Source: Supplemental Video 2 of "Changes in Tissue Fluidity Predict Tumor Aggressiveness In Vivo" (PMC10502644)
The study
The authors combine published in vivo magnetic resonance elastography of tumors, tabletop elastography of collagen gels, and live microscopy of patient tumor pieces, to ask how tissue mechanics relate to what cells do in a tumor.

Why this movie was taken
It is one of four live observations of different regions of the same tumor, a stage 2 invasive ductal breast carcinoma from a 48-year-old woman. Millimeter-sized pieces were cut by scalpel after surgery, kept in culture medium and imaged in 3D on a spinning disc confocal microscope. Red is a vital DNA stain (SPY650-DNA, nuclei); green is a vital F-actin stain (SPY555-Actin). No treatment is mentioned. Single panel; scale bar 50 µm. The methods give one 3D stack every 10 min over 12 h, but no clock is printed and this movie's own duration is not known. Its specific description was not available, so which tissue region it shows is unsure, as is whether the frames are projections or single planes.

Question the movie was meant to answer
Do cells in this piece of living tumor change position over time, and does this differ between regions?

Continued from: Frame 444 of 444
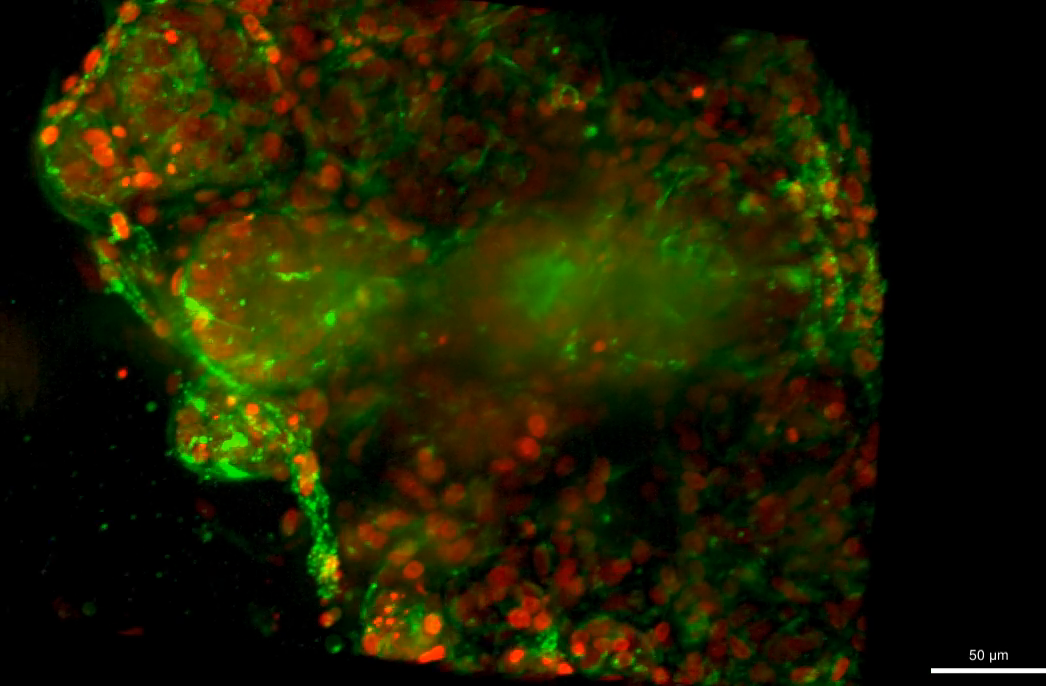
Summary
This breast carcinoma piece holds packed, probably epithelial nests in mixed stroma. In its largest cord, F-actin concentrates along the axis, with scalloped borders and a ring around a nucleus, suggesting cell cortex around a flattened lumen or enclosed pockets. In epithelia generally, cortical tension and adhesion restrain neighbour exchange.

No clock is printed, but the movie holds 73 successive images; at one stack per 10 min they span 12 h, so I read it as time. Early on, a loose corner folds inward by 20–28 µm (frames 19–67, about 80 min) while adjacent tissue moves 2–3 µm. Later, single small cells move in otherwise stable nests: a bright nucleus wanders about 40 µm in an hour within the cord (157–193), an actin-rich cell keeps changing shape in the lobe (271–444), and a small DNA-positive body goes out to the upper nest's rim and back (379–439). Many structures fade or appear in nest and stroma together, so the piece probably also slips in depth.

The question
Yes, some cells change position, but most do not flow. Trackable nuclei shift only about 1–2 µm per hour relative to their neighbours, with no clear ranking of cord, stroma and margin. The same measure gave about 3.8 µm in a much more active piece of this tumor (Video 3) and 0.6 µm in a quiet, stroma-rich one (Video 4), so this piece lies between. Against that background a few small cells, probably immune, travel tens of micrometres with reversals, and one loose corner moves collectively. Limits: tracking favours slow nuclei that stay visible, depth slippage hides others, and no lineage marker shows whether carcinoma cells themselves migrate. Lack of visible exchange does not prove the tissue is jammed.

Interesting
1. The cord may retain glandular polarity. Axial actin and scalloped borders (frame 99) suggest apical cortex around a lumen or pockets; a matrix core is possible. I am moderately sure the actin belongs to cells, less sure of a lumen. ZO-1, MUC1 and laminin staining of the same piece would test this.

2. Small cells may move through nests whose large nuclei stay put. Reversal and deformation favour lymphocytes; in slices of human lung and ovarian carcinoma, CD8 T cells move faster in tumor islets than in stroma [PMC4600956]. Confidence in movement is good, in identity moderate. Nearly fixed bright bodies in the upper nest (379–444) are more likely apoptotic. Live CD45 and caspase labels with frequent stacks would separate them.

3. The loose corner may be pulled in by contractile cells at the cut edge, or may simply settle. Confidence in the movement is good, in a cause low. Imaging with a myosin inhibitor, or laser cuts across the corner, would show whether it carries tension.

